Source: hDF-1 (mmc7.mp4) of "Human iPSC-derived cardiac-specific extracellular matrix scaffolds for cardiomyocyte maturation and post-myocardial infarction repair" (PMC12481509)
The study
The authors grow aligned fibroblast sheets on micro-grooved PDMS, remove the cells, and seed human iPSC-derived cardiomyocytes (hiPSC-CMs) on the remaining ECM. They compare ECM from hiPSC-derived cardiac fibroblasts, primary adult cardiac fibroblasts and human dermal fibroblasts (hDF), with collagen-I-coated cover glass as a further comparison.

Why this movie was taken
It is one of four hDF videos, showing hiPSC-CMs on the non-cardiac hDF-ECM, filmed after 7 days of culture to assess contractile function by image correlation (tracking displacement and strain). Single panel, greyscale, apparently transmitted light with no fluorescent marker; the methods call the recordings confocal videos. Analysed videos had about 400 images of 704 × 532 µm, but it is unsure whether that scale applies to this file. No clock, scale bar or label; frame interval not given. Whether "1" means a replicate or a field is not stated.

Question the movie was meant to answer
Do the cells on this matrix move, and if so with what rhythm, extent, direction and uniformity across the field?

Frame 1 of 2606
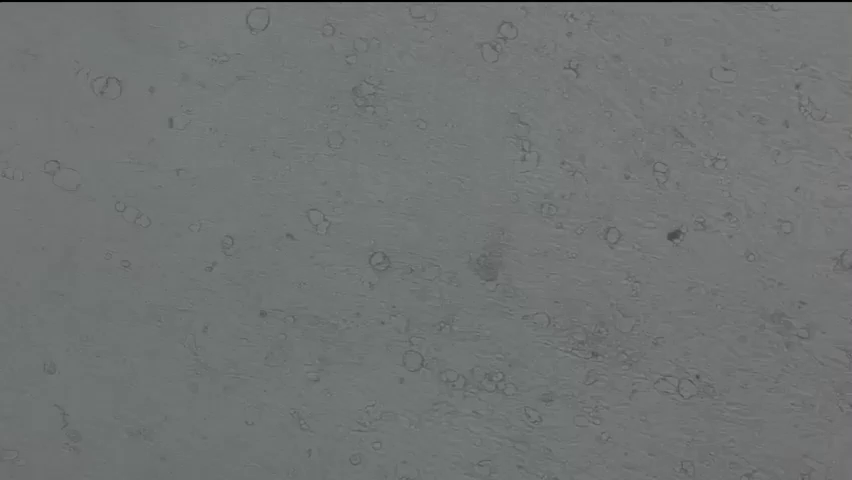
Human iPSC-derived cardiomyocytes sit here on a decellularized matrix laid down by dermal fibroblasts, and the movie will test whether this non-cardiac scaffold supports coordinated beating. Such cells typically fire spontaneously: an action potential opens L-type calcium channels, calcium entry triggers further release from the sarcoplasmic reticulum, and myosin pulls on actin until calcium is pumped away. Gap junctions can spread the excitation between neighbours, while integrins anchor the cells to matrix fibres, whose alignment can orient myofibrils and therefore the direction of shortening.

At day 7 the layer looks largely flat and low in contrast, as expected for thin, spread cells seen without a label, so cell borders and sarcomeres cannot be resolved. Fine streaks share one dominant axis across much of the field, consistent with aligned matrix and cells elongated along it, though the two cannot be separated here. Scattered rounded bodies, some in pairs or clusters, and a few dark clumps are probably poorly attached or dying cells, large blebs or debris; they could be carried passively by a contracting layer beneath them. One frame cannot reveal whether the cells are contracting or at rest, so rhythm, extent and coupling remain open, and this image serves as the positional reference.

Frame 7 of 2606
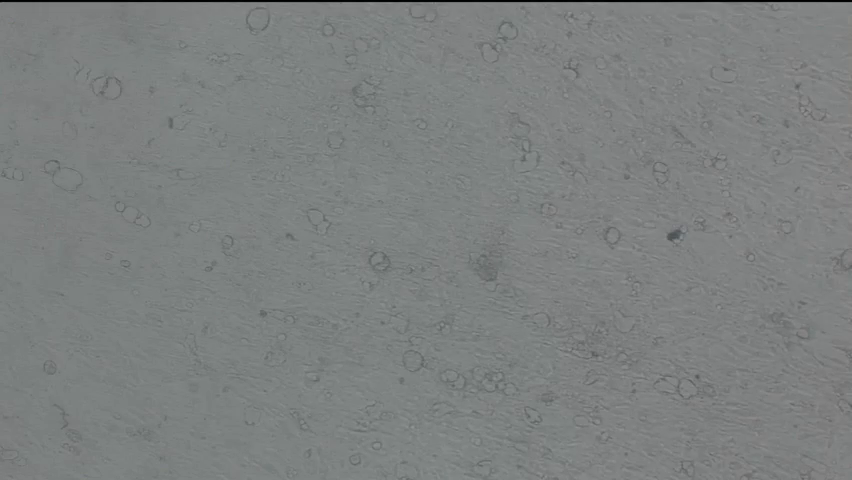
The layer shows no contraction over these six frames: rounded pairs, chains of bodies and the dark clumps keep their positions and spacing, so nothing visible is pulling on them. The cardiomyocytes may be between beats, with calcium low and the tropomyosin-troponin complex holding myosin off actin. hiPSC-CMs commonly beat about once every one to two seconds, so a gap this short could fall within one diastole at ordinary video rates. Weak, very local or absent contraction would look the same, and the frame interval is unknown.

The first note read too much into the flat look of the layer: the fine texture emerging everywhere without displacement is the video encoding settling, not cells changing. The texture now reveals streaks across nearly the whole field, close to one axis on one side and tilting gradually toward the other. Aligned matrix and elongated cells probably both contribute, so any shortening might follow that slightly fanned axis.

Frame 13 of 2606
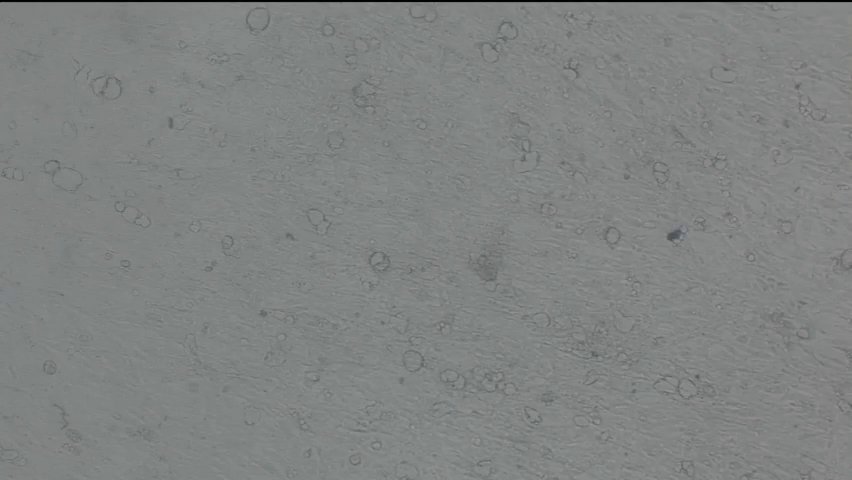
The cardiomyocyte layer still shows no contraction. The joined rounded bodies, the vesicle-like cell near the centre and the dark clumps keep their positions, outlines and spacing, both along the streaks and across them. Shortening cells would draw neighbouring landmarks together and then let them recoil, and neither is visible here. Slight changes in the fine texture occur without any shift of these landmarks, so they are not evidence of twitching.

This extends the quiet period to about twelve frames, which at ordinary video rates would be roughly half a second, still short enough to fit within one diastole of a slowly beating hiPSC-CM layer. The cells are therefore probably resting between action potentials, although contraction too weak to see, or cells that are not beating at all, remain possible. Rhythm and coupling cannot yet be judged.

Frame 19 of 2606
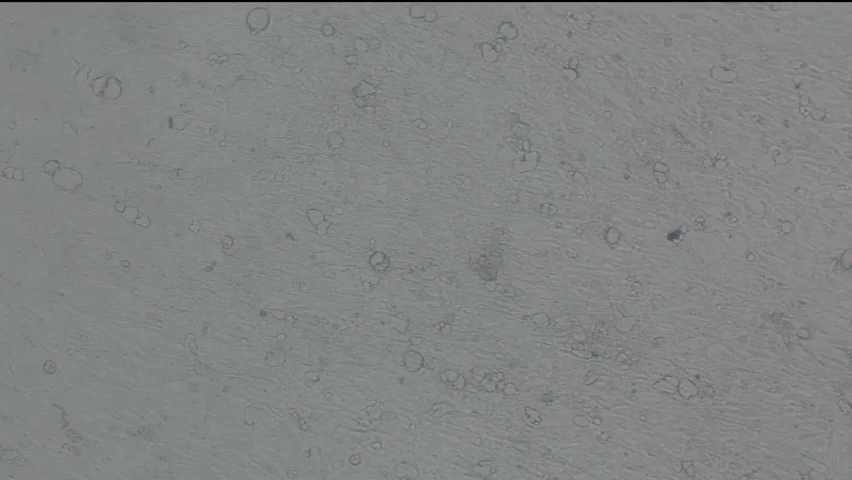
The cardiomyocyte layer still shows no beat. Along the streaks, the two-lobed body, the granular clump and the rounded cells beside them keep their spacing, and across the streaks they neither converge nor shear. Slightly crisper streaks without displacement are an encoding effect, not shortening of the cells or tightening of the matrix.

In other hiPSC-CM cultures, a contraction and relaxation cycle usually takes several tenths of a second. If this movie plays near ordinary video rates, a twitch starting within these six frames would probably still be displacing landmarks now, so the layer is most likely still at rest. The quiet stretch is now about eighteen frames, perhaps 0.6 to 0.7 seconds at such rates. That still fits a diastolic pause and does not show that the dermal matrix suppresses beating; very weak contraction also remains possible.

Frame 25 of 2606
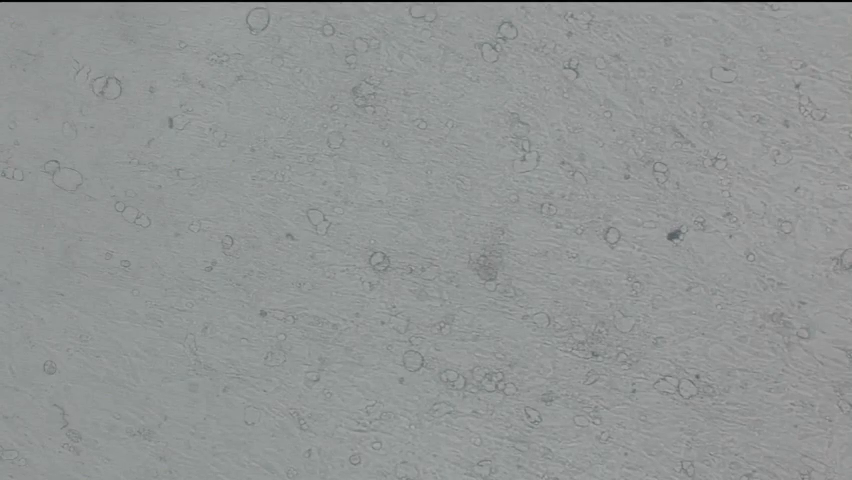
The cardiomyocyte layer still shows no beat. Around the dark clump, the divided oval body, the chain of joined vesicles and the nearby rounded cells keep their spacing along and across the streaks. The whole field is slightly brighter, but evenly and without displacement, so this is probably a lighting or exposure change rather than cells thinning or relaxing.

The quiet stretch now spans about 24 frames, or roughly 0.8 to 1 second if the movie plays in real time at ordinary video rates. A field-wide beat faster than about one per second should probably have begun to show by now, so fast, strong, synchronous beating is becoming less likely. A slower rhythm, with cells still drifting toward threshold in diastole, remains quite compatible with these frames. So do twitches too small to move these landmarks, some of which may be only loosely attached and so poor reporters of strain, and a layer that is not beating.

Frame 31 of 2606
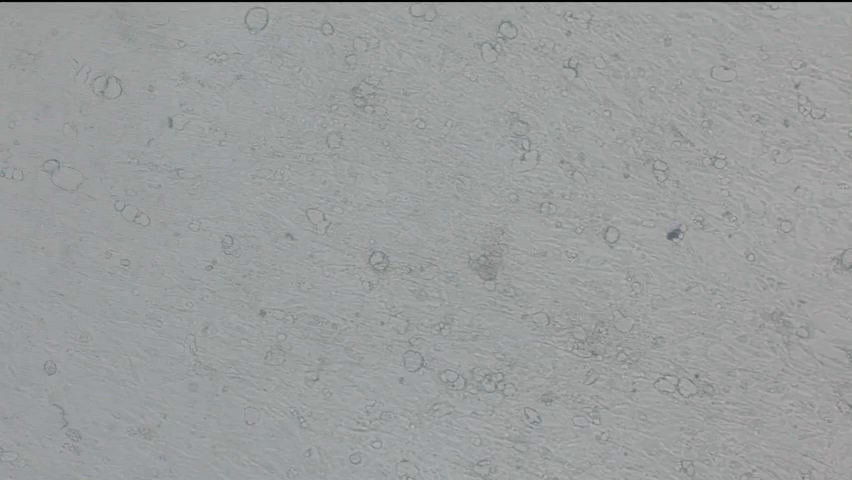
The cardiomyocyte layer now beats for the first time. Between frames 26 and 31 the bodies riding on it jump within a single five-frame step. The divided oval body beside the dark clump moves by roughly 7% of its own length, mostly across the streaks, while the vesicle cluster moves the opposite way. The layer is strained and not merely drifting, because spacings change: the gap from the divided oval to the round cell next to it widens by about 1%, and that from the granular clump to the vesicle cluster by about 0.9%. Stretch there implies shortening elsewhere in the sheet.

Such a fast onset, about 0.2 seconds or less at ordinary video rates, is what myosin would produce once calcium entry has triggered release from the sarcoplasmic reticulum. Widely separated parts of the field move in the same step, which suits excitation shared through gap junctions. The preceding 26 or so quiet frames, about 1 second, were therefore diastole. The simultaneous brightening is an exposure change.

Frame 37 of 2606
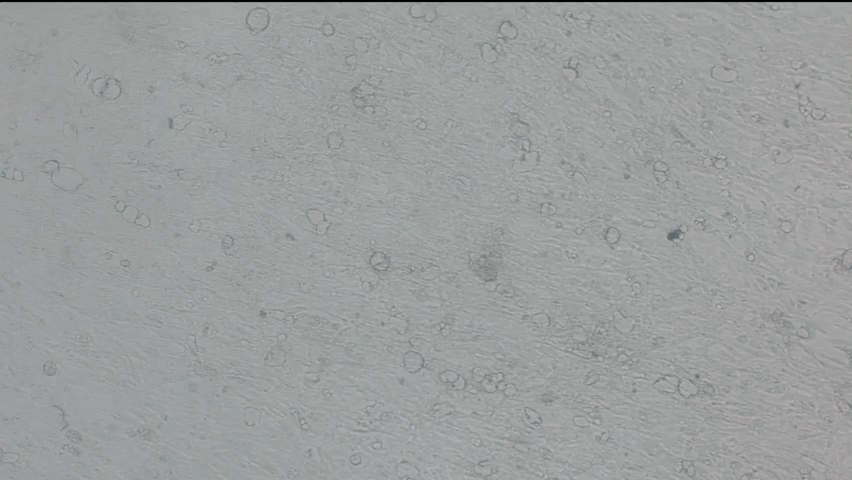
The cardiomyocyte layer starts to relax from its first beat, and unevenly. By frame 36 the divided oval body and the round cell beside it keep about 60% of their extra separation, whereas the gap between the cleft round cell and the large round cell is still fully widened and that between the granular clump and the vesicle cluster has already lost most of its stretch. A drift of dish or camera would move these bodies together and leave their spacing unchanged; some shared shift is present, but it cannot explain these differences.

Relaxation probably reflects calcium being pumped back into the sarcoplasmic reticulum by SERCA and out of the cell by the sodium-calcium exchanger, so that cross-bridges detach and stretched cells and matrix recoil. Uneven recoil could come from cells that clear calcium at different rates, or from differences in how firmly each patch is held by its neighbours and the dermal matrix. These frames cannot separate the two.

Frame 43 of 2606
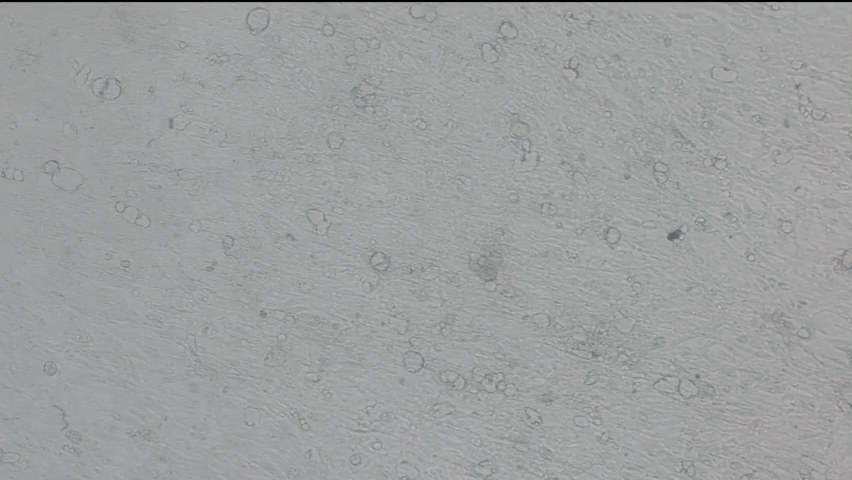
The cardiomyocyte layer is partway through relaxation, with no new beat. Around frames 41 to 46 the granular clump and the vesicle cluster have recovered about four-fifths or more of the stretch between them, as have the divided oval body and its round neighbour. The cleft round cell and the large round cell still keep roughly half of theirs. The sheet is thus returning toward its resting layout without yet being fully there.

Recovery is clearly slower than onset: tension appeared within five frames, whereas its release is still incomplete some 12 to 15 frames later, around 0.5 seconds at ordinary video rates. That asymmetry is typical of cardiac muscle, because calcium is released in a burst but must be pumped away, and it argues against vibration of the dish. The direction of return simply reverses the contraction, so matrix and neighbouring cells probably act as the spring. One beat gives no rhythm yet.

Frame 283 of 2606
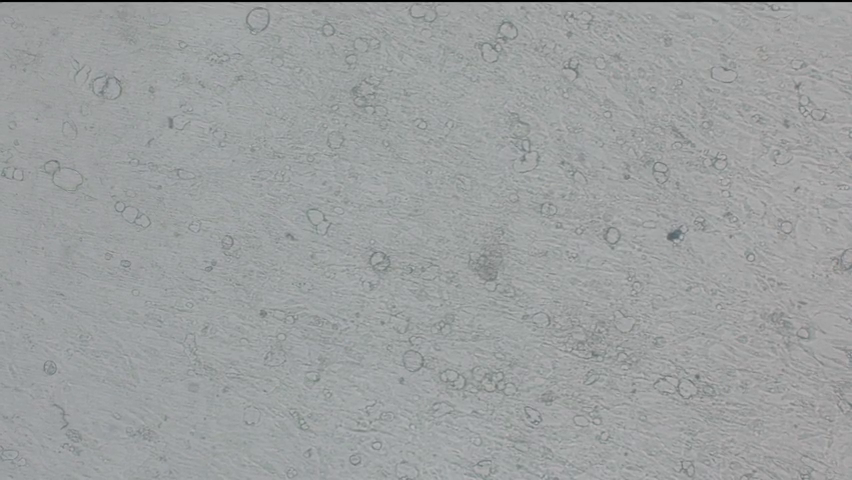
The cardiomyocyte layer beats four more times in this stretch, with onsets close to frames 86, 131, 186 and 241, and frame 283 catches it at rest just before the next. Each time, the gap between the granular clump and the vesicle cluster and that between the cleft round cell and the large round cell widen and then close again. Contraction appears within five frames and relaxation takes about 25.

The beats are spaced about 45 to 55 frames apart, roughly 1.7 to 2.2 seconds at ordinary video rates, or 27 to 34 beats per minute. No pacing is described for this movie, so a spontaneous pacemaker within the sheet is likely, with membrane potential drifting to threshold during each long diastole. The layer recoils to the same layout after every beat, so there is no slow contracture or peeling from the dermal matrix. Bodies in all parts of the field move in the same step, consistent with electrical coupling.

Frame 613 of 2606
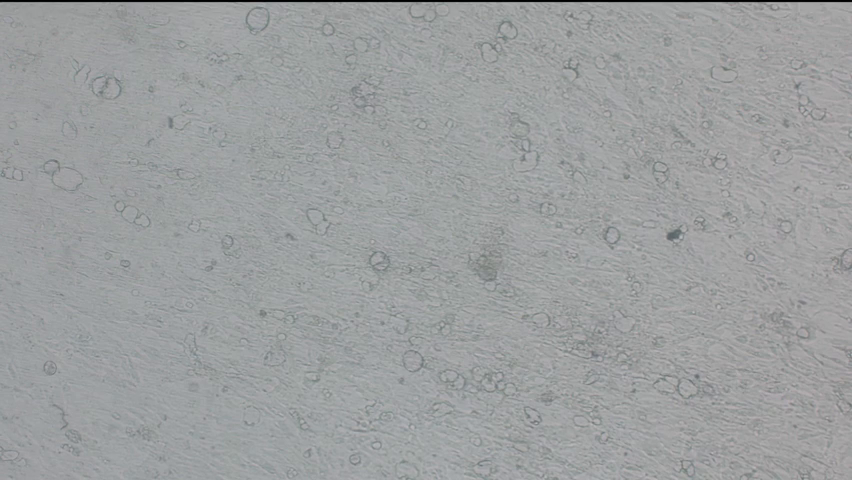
The cardiomyocyte layer contracts seven times here, with onsets close to frames 291, 341, 391, 446, 501, 546 and 601, and frame 613 falls late in the relaxation of the last. The spacing stays near 50 frames, about 1.7 to 2.1 seconds at ordinary video rates, so one steady pacemaker probably leads the sheet.

Movement is small but repeats in the same pattern from beat to beat: the rounded bodies shift by a few percent of their own diameter, and gaps between neighbours change by about 1% or less. The same places move the same way each time, which suggests that the layout of the sheet and its attachments decides which patches shorten and which are stretched. Between beats the bodies return to their resting spacing, so cells and matrix recoil elastically. The rounded bodies follow the sheet and do not float freely, so most are probably settled on it or tethered.

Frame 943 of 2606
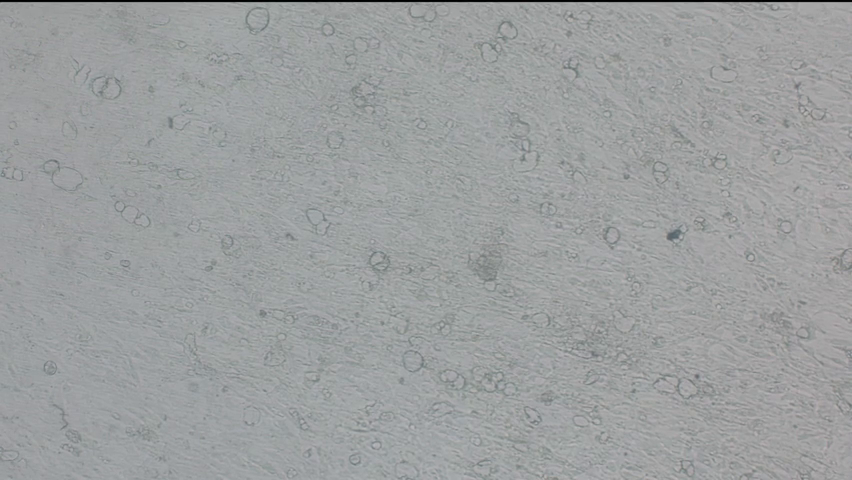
The cardiomyocyte layer beats seven times in this stretch, with onsets close to frames 651, 686, 721, 776, 821, 876 and 926; frame 943 catches relaxation after the last. Two successive cycles are short, about 35 frames each instead of 50, before the usual spacing returns. The early beats are field-wide and as large as the rest, so the whole sheet took part.

That could be a brief change of the leading pacemaker or premature firing from another site, both plausible in spontaneously active hiPSC-CMs. Equally, some frames may have been lost in recording, which would shorten the apparent interval without any change in the cells; the movie has no clock to decide. An early beat of undiminished size would fit calcium stores that had refilled by then, if the intervals are real. The rounded bodies keep their outlines while riding the beats, with no visible swelling or bursting.

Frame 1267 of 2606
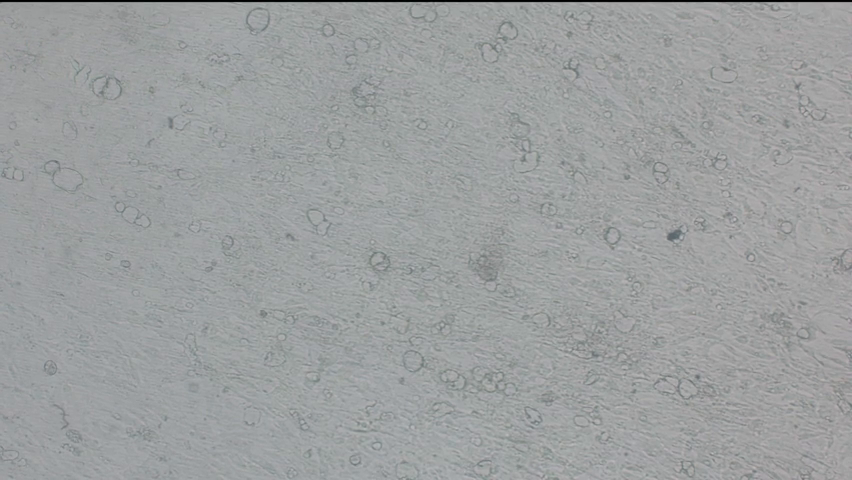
The cardiomyocyte layer keeps beating, with six contractions at onsets close to frames 981, 1026, 1081, 1131, 1181 and 1231, and lies at rest in frame 1267. The cycle is again 45 to 55 frames, about 1.7 to 2.1 seconds at ordinary video rates, so the earlier short cycles did not start a faster rhythm.

Each twitch stays above half its height for about 15 frames, around 0.5 to 0.6 seconds, and the layer rests for most of the rest of the cycle. Long diastoles like these give SERCA and the sodium-calcium exchanger time to clear calcium, consistent with full return of the landmarks to their resting spacing. Nearly half the movie has passed with no gain or loss of resting tension, so the attachments to the dermal matrix hold under repeated loading. Without a calcium or voltage signal, the electrical events behind the beats are inferred from the movement.

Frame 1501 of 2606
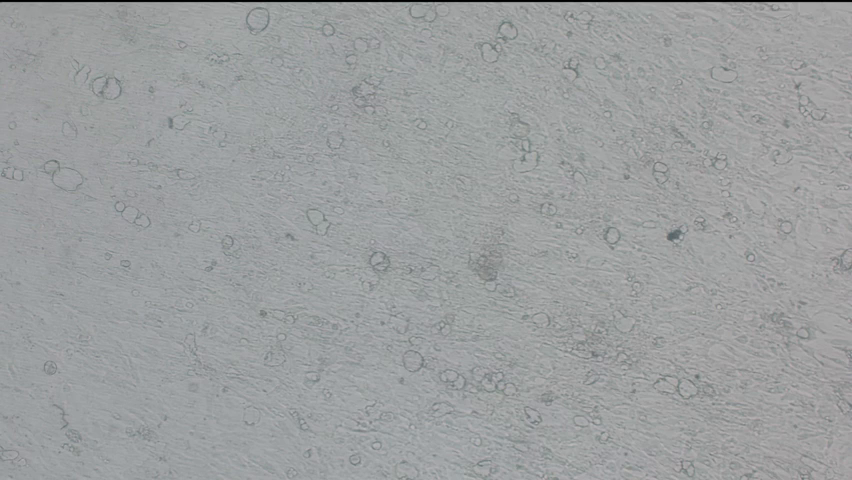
The cardiomyocyte layer contracts five times over these 8 to 10 seconds, with onsets close to frames 1281, 1331, 1381, 1436 and 1481; by frame 1501 it has almost finished relaxing. Vesicle cluster and granular clump move apart by about half a percent at each beat and then return.

The streaks between the rounded bodies move with them, so it is the sheet that deforms and not merely loose bodies that rock. The streaks belong to cells, matrix or both, which fits force passing through integrin adhesions into the fibres that hold the cells. Some neighbouring landmarks part while others draw together, so the beat is a patchwork in which actively shortening patches probably stretch weaker or quieter ones between them. In other hiPSC-CM sheets, mechanical contraction likewise starts at several sites although excitation spreads across the sheet (PMC7511828).

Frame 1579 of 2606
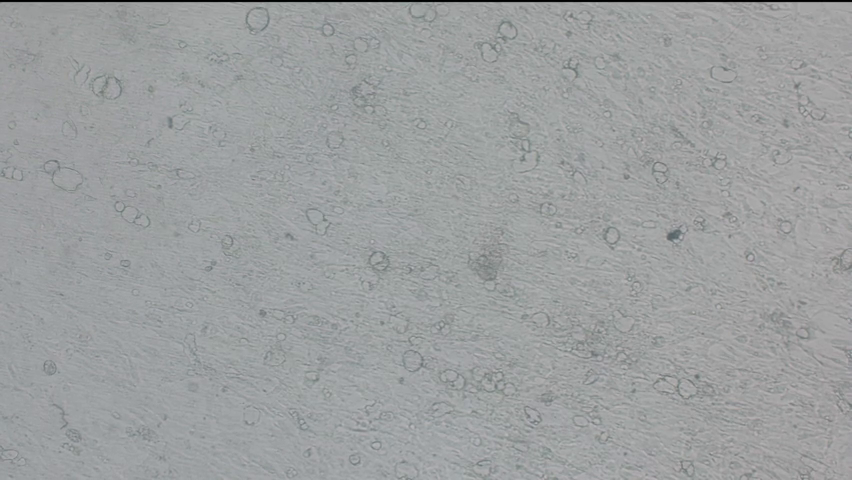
The cardiomyocyte layer completes one full beat here, with onset close to frame 1536, and frame 1579 falls late in the diastole that follows. The twitch is field-wide and then recoils fully, as the vesicle cluster and granular clump regain their spacing.

The interval from the previous beat, about 55 frames, is roughly 1.8 to 2.3 seconds at ordinary video rates, so a window of under 80 frames would be expected to hold only one or two beats. The pause between them is real electrical and mechanical rest: in other hiPSC-CMs, weak inward-rectifier potassium current leaves the membrane free to drift slowly up to threshold, and that drift sets the rate. A single beat adds little on rhythm, but its size and recovery match those seen before, so neither force nor elasticity has visibly declined.

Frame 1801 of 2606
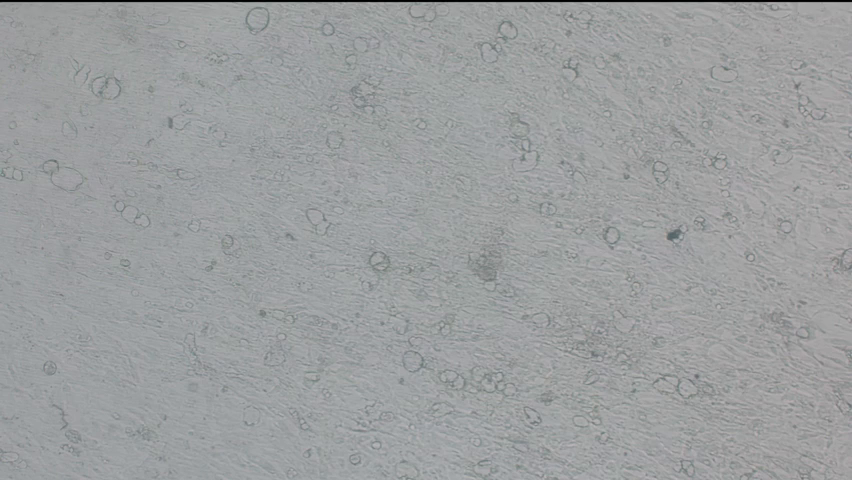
The cardiomyocyte layer contracts five times in this stretch, with onsets close to frames 1586, 1636, 1686, 1741 and 1786, and frame 1801 catches it while still partly contracted. The granular clump and vesicle cluster, and the cleft and large round cells, are pulled apart at each beat and then recover.

The cycle holds at 45 to 55 frames, close to 30 beats per minute at ordinary video rates. All parts of the field reach full displacement within the same five-frame step, roughly 0.2 seconds. That supports coupled excitation, probably through gap junctions, but is too coarse to show a direction of spread, since conduction across a field this size would usually take far less time. Beat size is steady and the resting spacing does not creep, so there is no sign of fatigue, contracture or detachment from the dermal matrix.

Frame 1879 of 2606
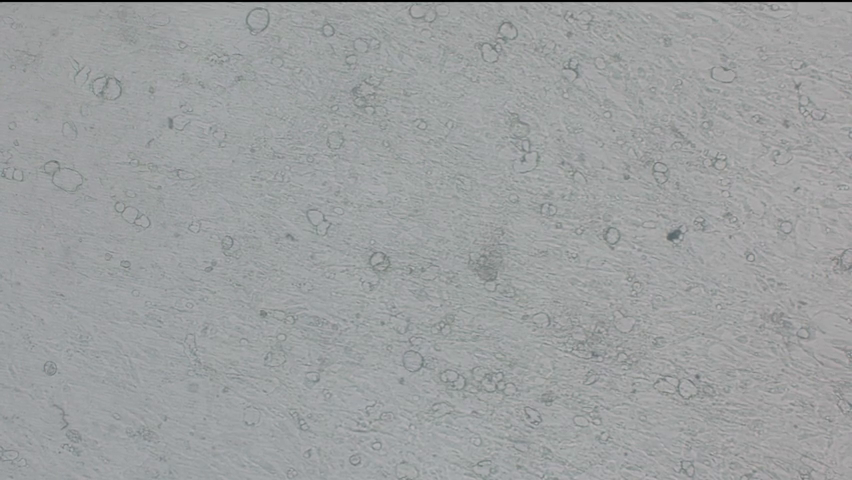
The cardiomyocyte layer beats once in this short stretch, with onset close to frame 1841, and by frame 1879 it has returned to rest. The start of the interval also contains the last of the relaxation from the beat before.

The gap of about 55 frames from that beat continues the same slow rhythm, near 30 per minute at ordinary video rates. The twitch again begins abruptly and fades over some 25 frames, so force rises faster than it falls, as expected when calcium release is quick and its removal slower. The landmarks regain their resting spacing, so cells and matrix store the strain elastically and return it. Rates in real time assume that playback is neither slowed nor padded with repeated frames; the count of frames per beat does not depend on that.

